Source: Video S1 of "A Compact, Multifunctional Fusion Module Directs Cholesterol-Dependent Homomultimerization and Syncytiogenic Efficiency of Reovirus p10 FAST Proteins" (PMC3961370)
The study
P10 is a very small viral membrane protein that makes cells fuse. The authors compare p10 from avian reovirus (ARV) and Nelson Bay reovirus (NBV), using chimeras and mutants, to ask which parts control fusion activity and distribution at the cell surface, and whether membrane cholesterol plays a role.

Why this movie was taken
To follow p10 in live cells during acute cholesterol removal. QM5 fibroblasts were transfected with p10 tagged at its C-terminus with EGFP (green reports p10; the Methods name NBV p10, the caption says only p10) and imaged about 24 h later. Single panel, spinning-disc confocal, 100× magnification, in the plane of the plasma membrane. At t = 100 s, 20 mM methyl-β-cyclodextrin (MβCD), which chelates cholesterol, was flowed into the chamber; imaging continued for another 800 s. The Methods give 1 min intervals, but the file has 86 frames, so the frame interval is uncertain. No clock or scale bar is visible in the first and last frames.

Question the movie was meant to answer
Does the distribution of p10 at the plasma membrane change after MβCD is added, and if so, how and how soon?

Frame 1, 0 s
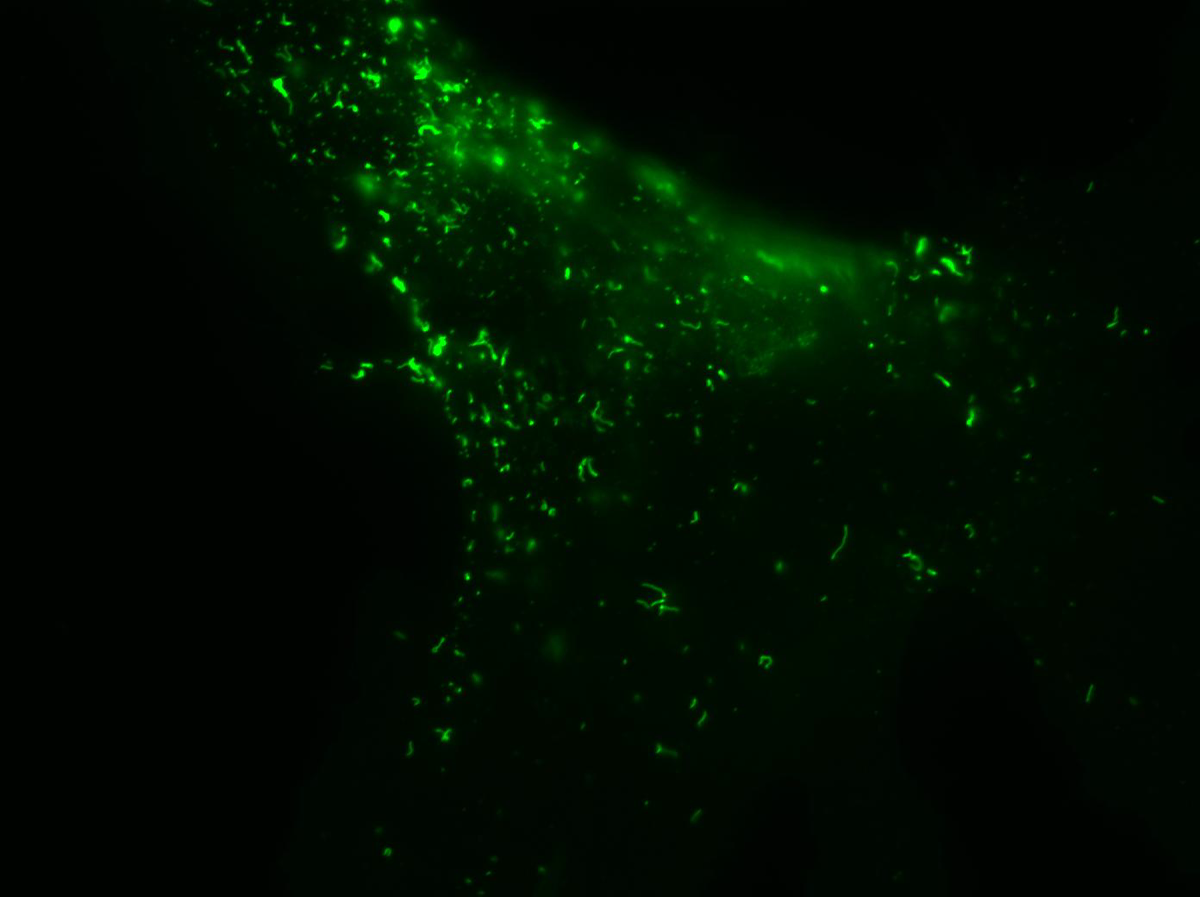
In this QM5 fibroblast, p10 is already gathered into discrete assemblies before any cholesterol has been removed. The p10-EGFP forms puncta and short, often curved or branched rods, separated by membrane with little signal. They are crowded along one arm and margin of the cell and sparse across the rest of its spread surface.

p10 is a nonstructural reovirus protein that crosses the membrane once. From other work, it is made at the ER and travels through the secretory pathway to the plasma membrane, with a small, fusion-active ectodomain outside and its tail in the cytosol, so the EGFP sits on the inner face. There it drives fusion with neighbouring cells, spreading infection through syncytia. Because each ectodomain is so small, local concentration of many copies probably helps it fuse membranes.

Cholesterol affects lipid packing and could help hold such clusters together; MβCD, added at 100 s, will test that by extracting it.

The rods could be elongated surface clusters, p10-lined membrane folds or tubules just beneath; this frame cannot separate these. The haze along the upper margin is probably p10 in thicker, out-of-focus cell regions, and the faint mesh-like patch below it may be p10 in internal membranes. Whether the cell is a syncytium is unclear, since nuclei are unmarked.

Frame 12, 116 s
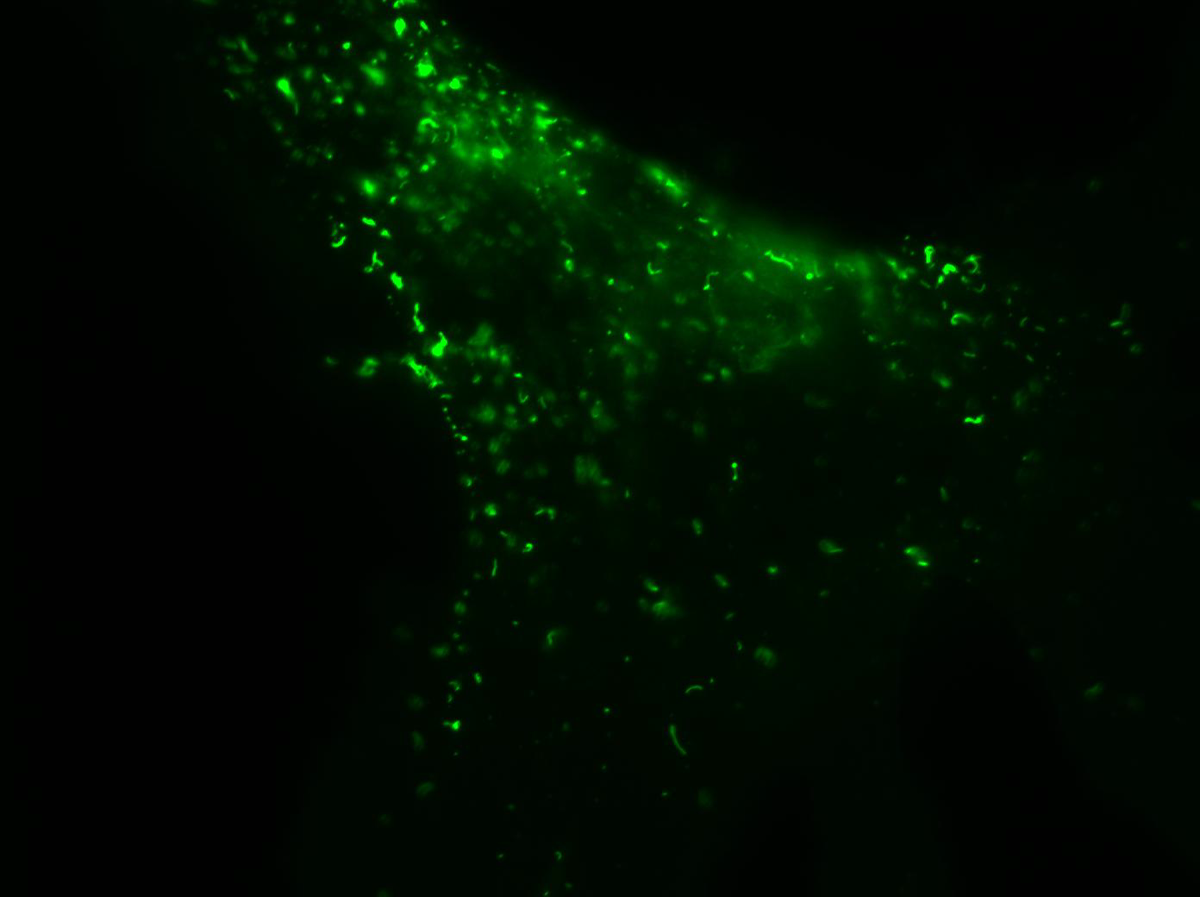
Before MβCD could act, the p10 assemblies kept their overall distribution but were not static. Through about 74 s, individual rods bent, lengthened and shifted over tens of seconds: a branched group inside the concave margin became two roughly parallel pieces, and a long rod on the spread surface curled and moved. Such flexible, mobile structures suit p10-rich membrane folds or tubules at least as well as flat surface clusters, though this is not decisive.

Between 74 and 95 s, just before the nominal addition, many puncta over the flat surface became broad, dim spots, and the number of sharp p10 assemblies fell by about a quarter, from roughly 400 to 306. It then held steady to 116 s. Rods at the upper margin and beads along the concave edge sharpened instead, and the faint signal outside the cell dropped at the same moment. This step probably marks fluid entering the chamber and shifting the membrane relative to the focal plane, so it is not evidence that p10 dispersed. The sharpened rods also support the earlier reading of the marginal haze as out-of-focus p10. Bright assemblies persist, and neither margin is yet clearly retreating.

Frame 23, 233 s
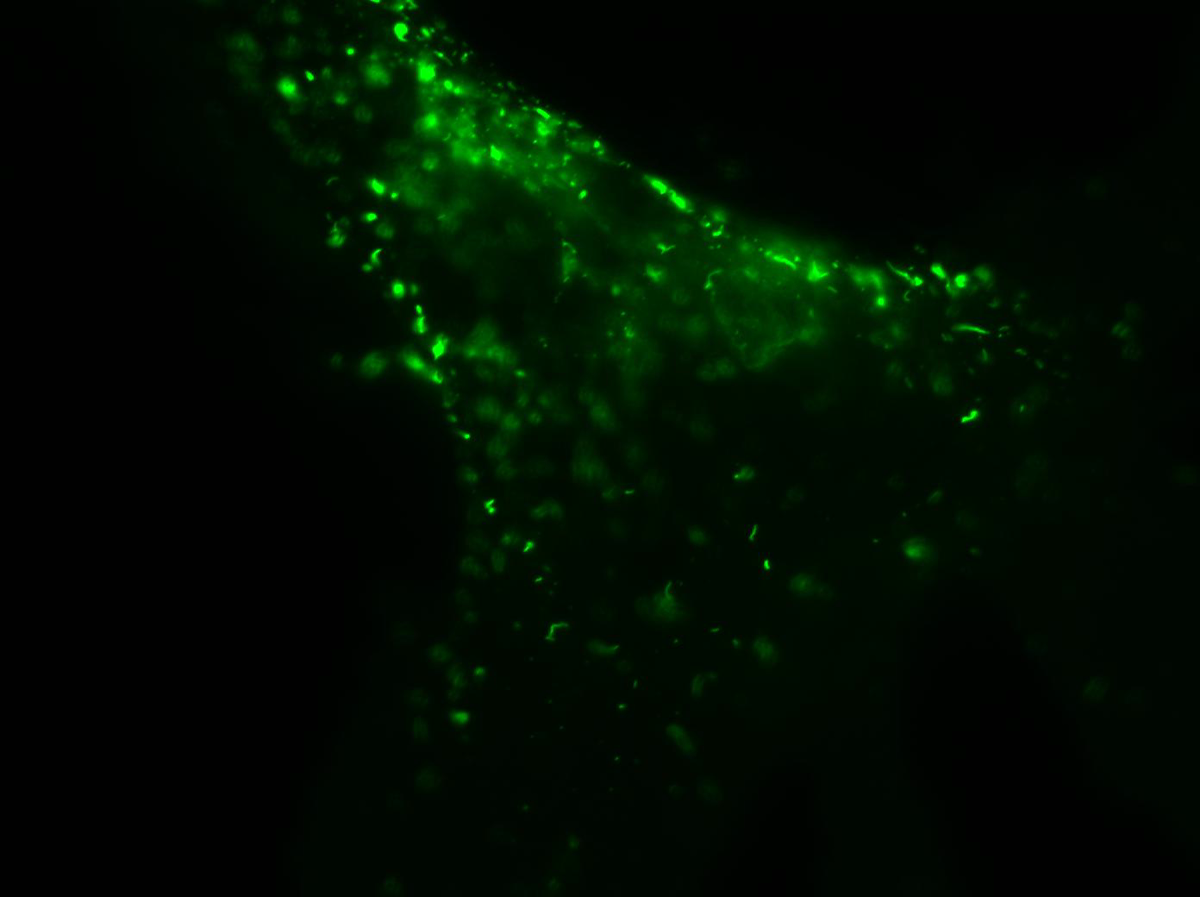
The cell begins to draw in its upper margin during this interval, while its p10 assemblies survive the first two minutes of MβCD. The central stretch of that margin holds still until about 130 s, then retreats steadily from about 140–150 s. The clusters at its far end, which had been creeping inward, speed up about twofold. MβCD draws on a fast-exchanging cholesterol pool and in other cells abolishes a TRPL channel current within 100 s (PMC6923273), so extraction is probably under way, though this movie does not measure it.

Flat-surface puncta start blurring again as the margin starts to move, and sharp assemblies fall from about 320 to 234. Isolated spots widen as they dim yet keep much of their summed signal, signal between clusters does not rise, and some other rods sharpen. A cell changing height as it draws in would explain the shared timing better than p10 spreading through the membrane, though slow focal drift could add to it.

Assemblies remain flexible. A curved rod near the far end of the upper margin extends by about 138 s and stays extended; a pair of linked puncta on the flat surface swings round between 159 and 191 s, and a nearby rod elongates and moves away. Similar motion preceded the drug, so it need not be a response.

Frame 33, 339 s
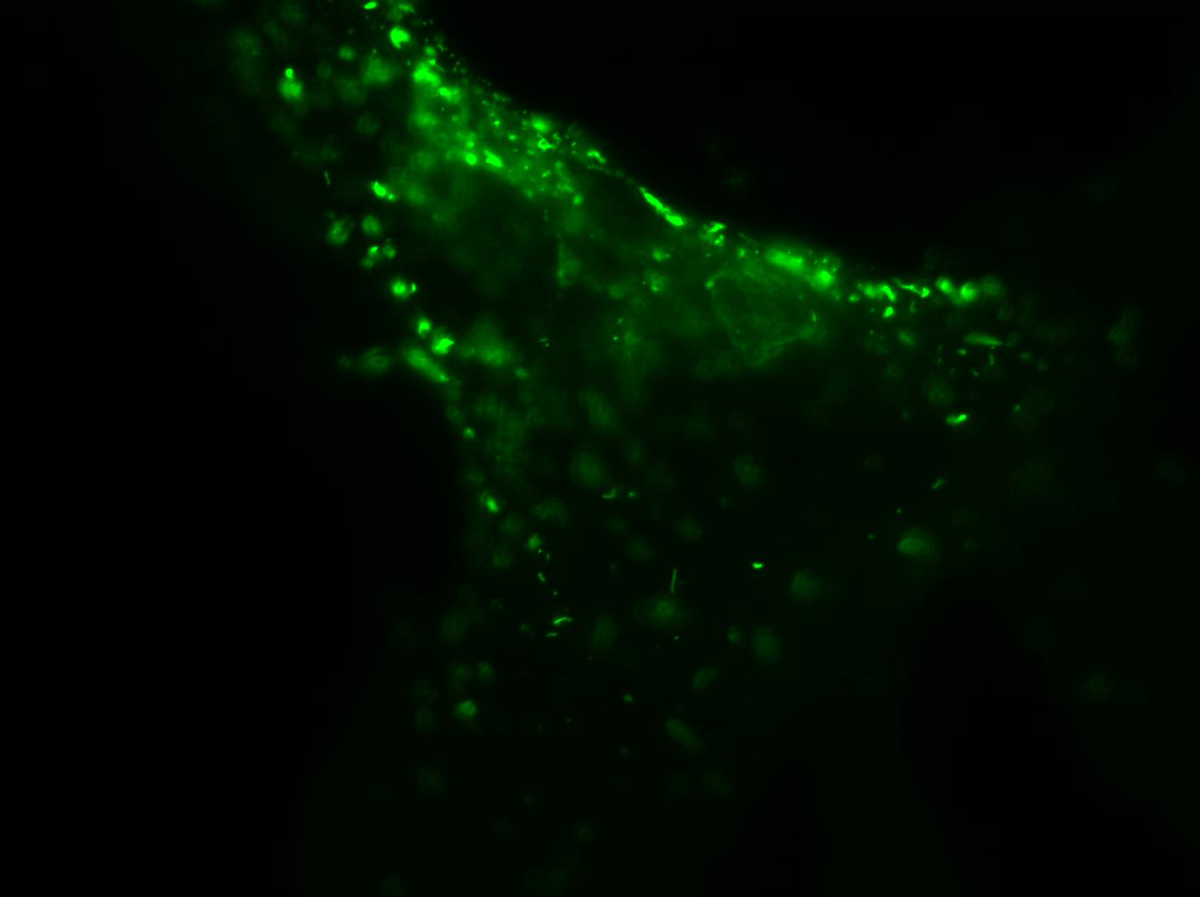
About four minutes into MβCD exposure, the cell keeps drawing in, and p10 still sits in discrete assemblies with no spread into the membrane between them, which argues against rapid, wholesale disassembly. The upper margin has now retreated inward by nearly the length of a long p10 rod, its far row of clusters becoming straighter, and the opposite edge near the cell's base has begun a smaller inward shift. Altered membrane tension or cortical actin after cholesterol loss could cause this: in cardiomyocytes MβCD raised membrane tension (PMC5335656), while in CHO cells acute MβCD left total F-actin unchanged (PMC9096963).

Along the central upper margin, from about 286 s, separate rods give way to a thicker, softer band. The assemblies could be crowding together as the edge retracts, but a continuing focus change could also blur neighbours into one.

On the flat surface, rods keep turning. One of two neighbouring rods vanishes abruptly between 254 and 265 s, while its partner keeps its size and a blurred spot turns up nearby, so it more likely left focus than joined its partner or dissolved. The mesh-like patch persists with a defined outline, which fits internal membrane, possibly around a nucleus.

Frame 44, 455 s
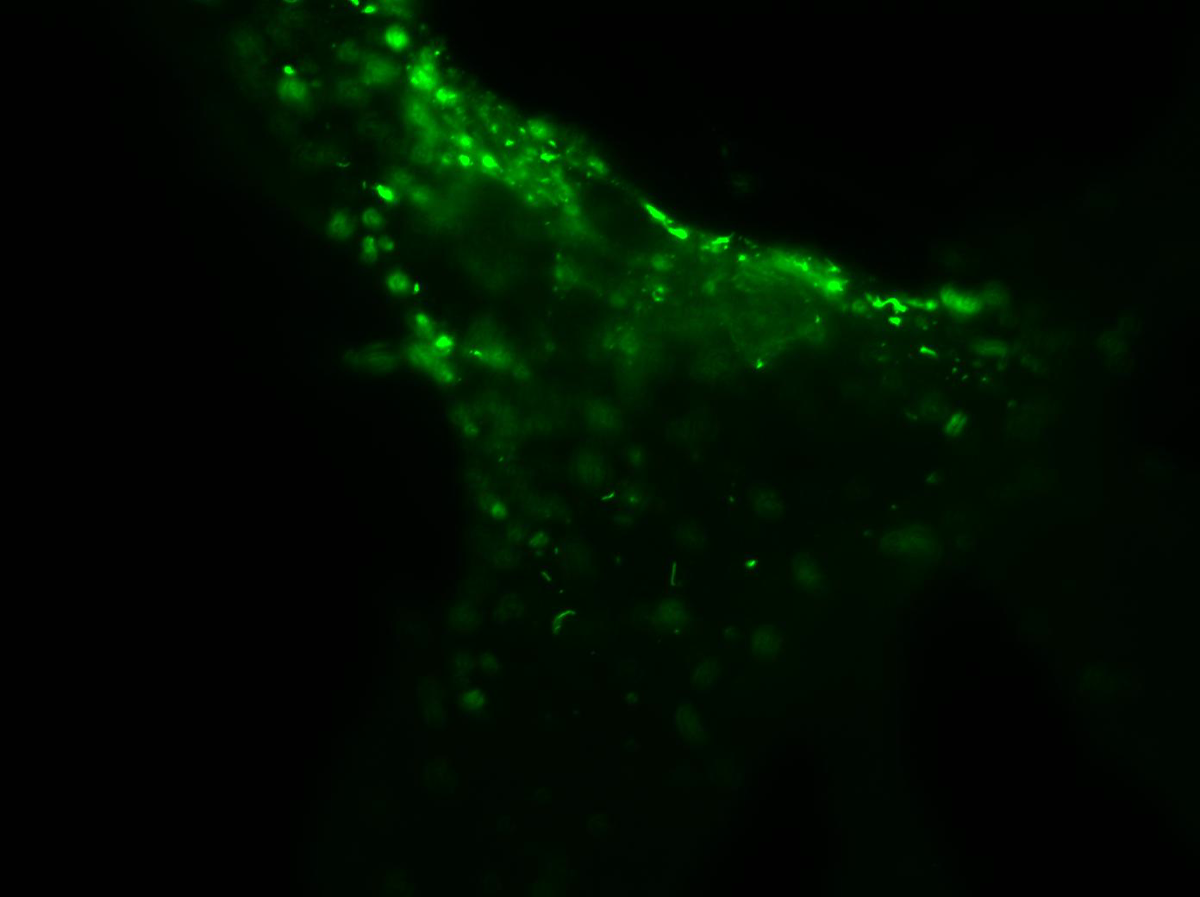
The cell is still drawing in its p10-rich margins, continuing the retraction that began soon after the nominal addition. The central and far upper margin moves steadily inward, while clusters on the lower part of the opposite edge shift toward it. Central rods barely move, so whole-field drift cannot explain this. MβCD may be altering cortical actin or membrane tension, but without an untreated control the cause remains uncertain.

The p10 assemblies are rearranging rather than dispersing. Along the far margin, separate pieces draw into a wavy, nearly continuous string, and neighbouring clusters become one broad body. Near the concave edge, two short rods give way to a single hooked rod around 381–402 s. Crowding or joining is plausible, but overlap and defocus could look the same.

The mesh-like patch loses contrast, and a bright p10 punctum appears at its lower corner by 434 s, either newly concentrated or brought into focus. Almost six minutes after nominal MβCD addition, discrete p10 assemblies still persist.

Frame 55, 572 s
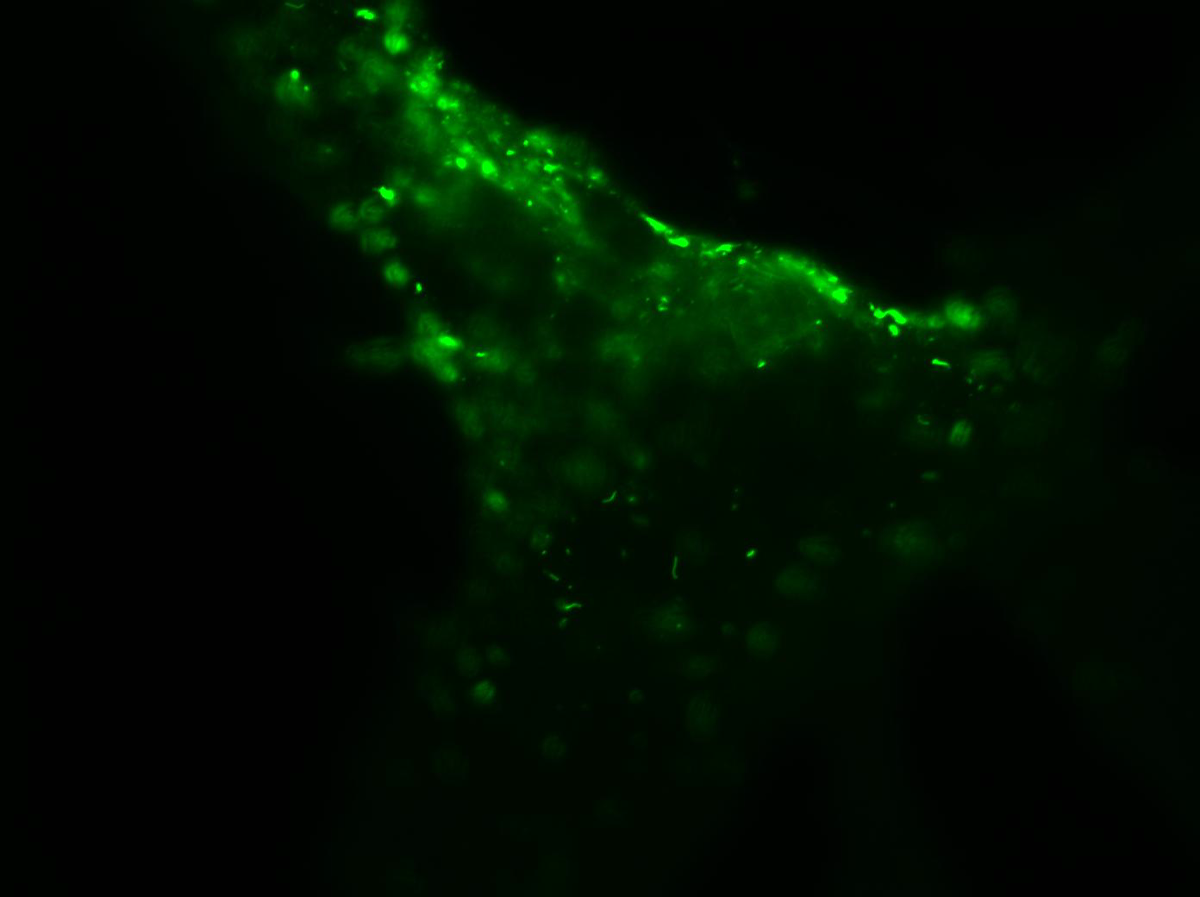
Nearly eight minutes into MβCD, the cell is still slowly drawing in, and p10 is being repositioned with its membrane rather than dispersing. The central and far upper margin moves inward, while several clusters on the lower surface move up toward it. The p10 punctum at the corner of the mesh-like patch hardly moves. That convergence supports contraction or changing cell shape over whole-field drift, but does not show that cholesterol loss caused it.

Along the central margin, p10 remains in a dense band that follows an increasingly smooth edge, while the wavy far string stays bright but its link to the next cluster softens. My earlier "continuous string" may therefore have been partly overlap, rather than stable joining.

The hooked rod near the concave edge opens and reshapes, leaving by 572 s a short, flatter rod with a small separate piece below. It may have divided, or part of it may have left focus. Other rods and puncta persist, so this is local remodelling, not general cluster dissolution.

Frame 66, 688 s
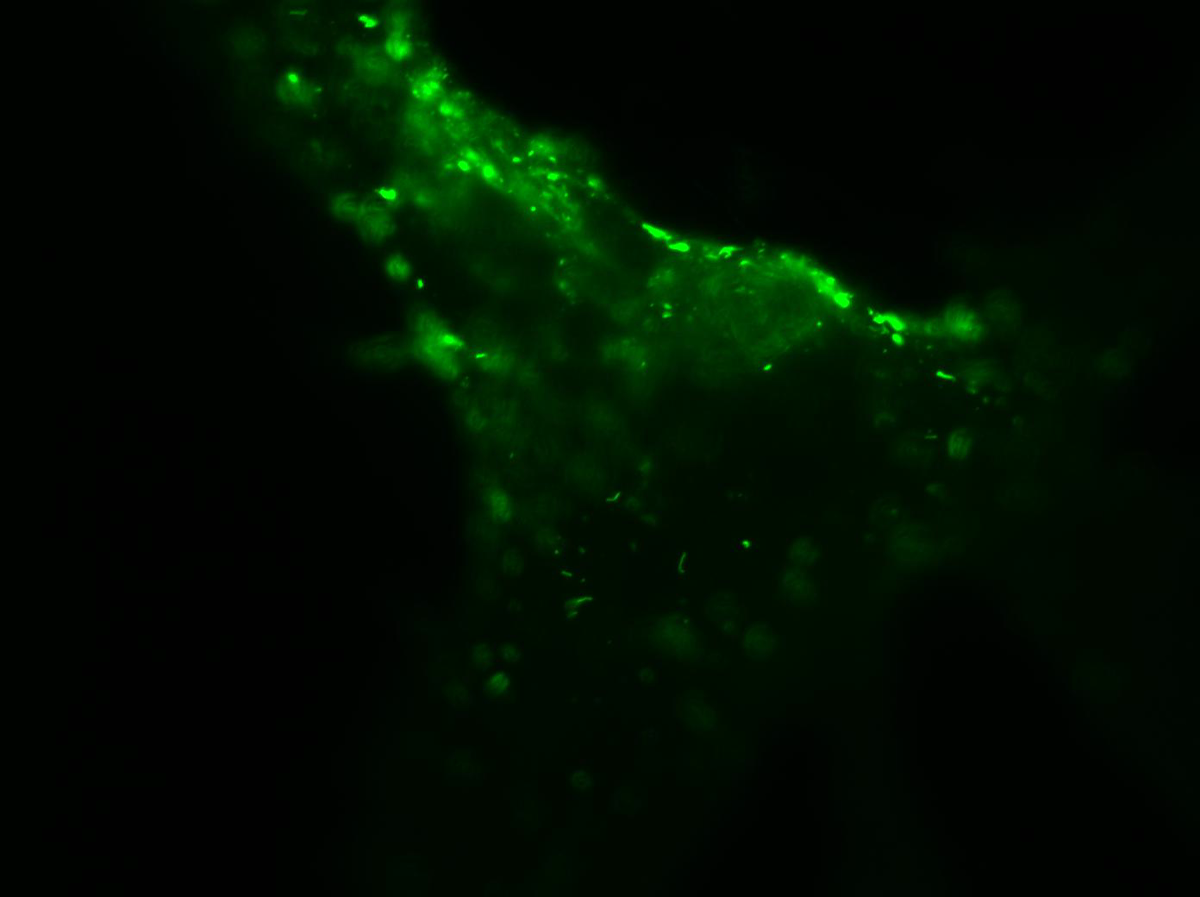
Nearly ten minutes after nominal MβCD addition, the cell keeps drawing in slowly, and p10 still holds together in discrete assemblies. The central and far upper margin, with its attached clusters, moves further inward, while clusters along the concave edge and several on the lower surface shift toward it. This continuing convergence fits contraction or a change in cell shape, though the movie cannot tie it to cholesterol loss.

The far wavy string compacts into a shorter, thicker body beside its lower punctum. Shrinking membrane area could be crowding p10 there, or a membrane fold could be tilting. On the flat surface, the remnant of the hooked rod tilts and its lower piece comes close again, forming a forked shape, so its apparent division at 572 s was probably reversible separation or partial loss of focus.

The mesh-like patch becomes smoother and less clearly outlined. Internal membranes may be rearranging or leaving focus; this is not evidence of p10 released from surface clusters.

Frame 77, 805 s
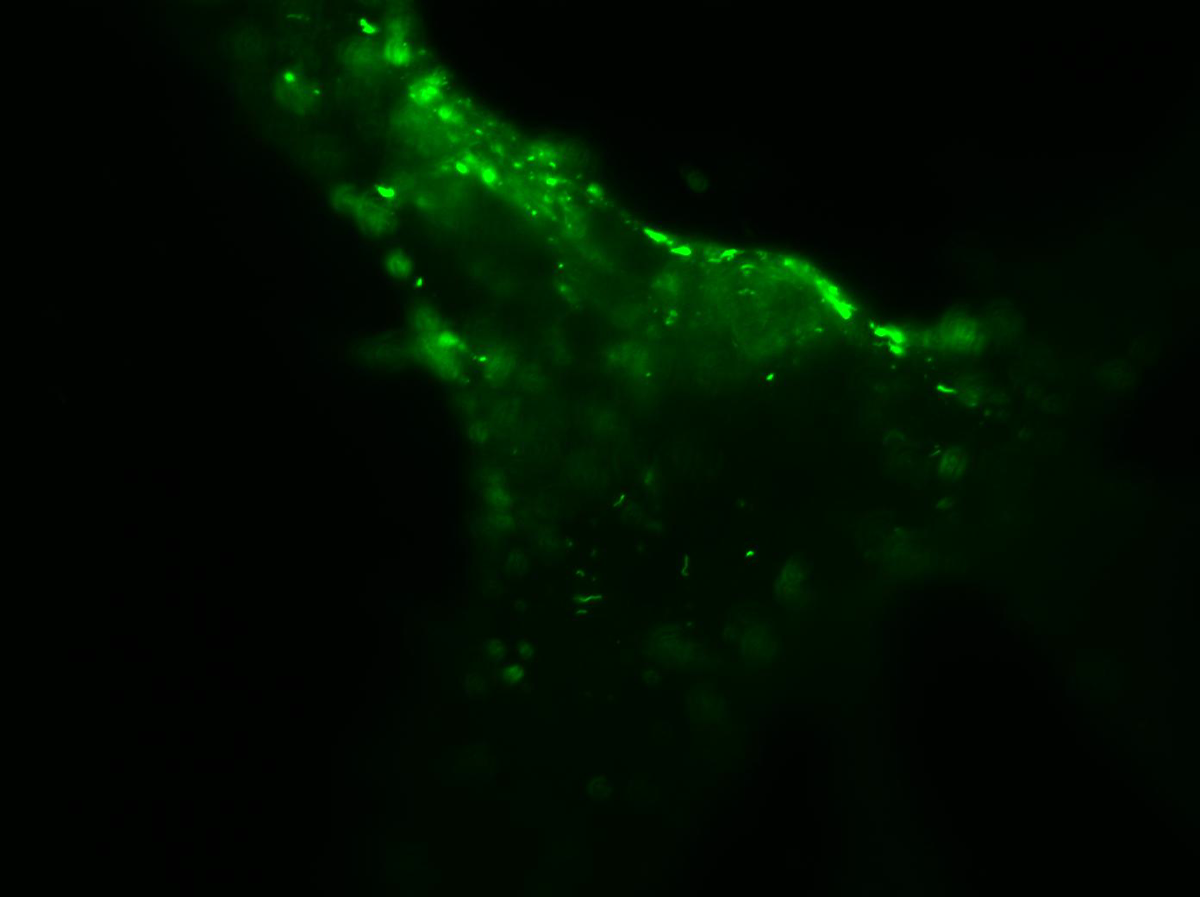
Nearly twelve minutes after nominal MβCD addition, the cell is still drawing in and its p10 remains gathered in discrete assemblies. The far upper margin moves inward again, now along with the nearby rod, a cluster on the adjacent surface and the punctum at the corner of the mesh-like patch, which had hardly moved before. Lower-surface clusters on the concave side shift toward the cell interior while those along the concave edge barely move, so this is still uneven deformation rather than whole-field drift.

Beaded p10 along the central margin becomes a smoother, more continuous band, and the far compact body tightens, probably because clusters crowd or overlap as the edge retracts. On the flat surface, the forked rod opens into a flatter rod with a separate piece below, so their contact at 688 s was not stable joining.

A p10-EGFP-positive fleck appears just outside the margin by 784 s and then blurs. It could be a shed membrane fragment or a vesicle drifting by, but its release was not seen.

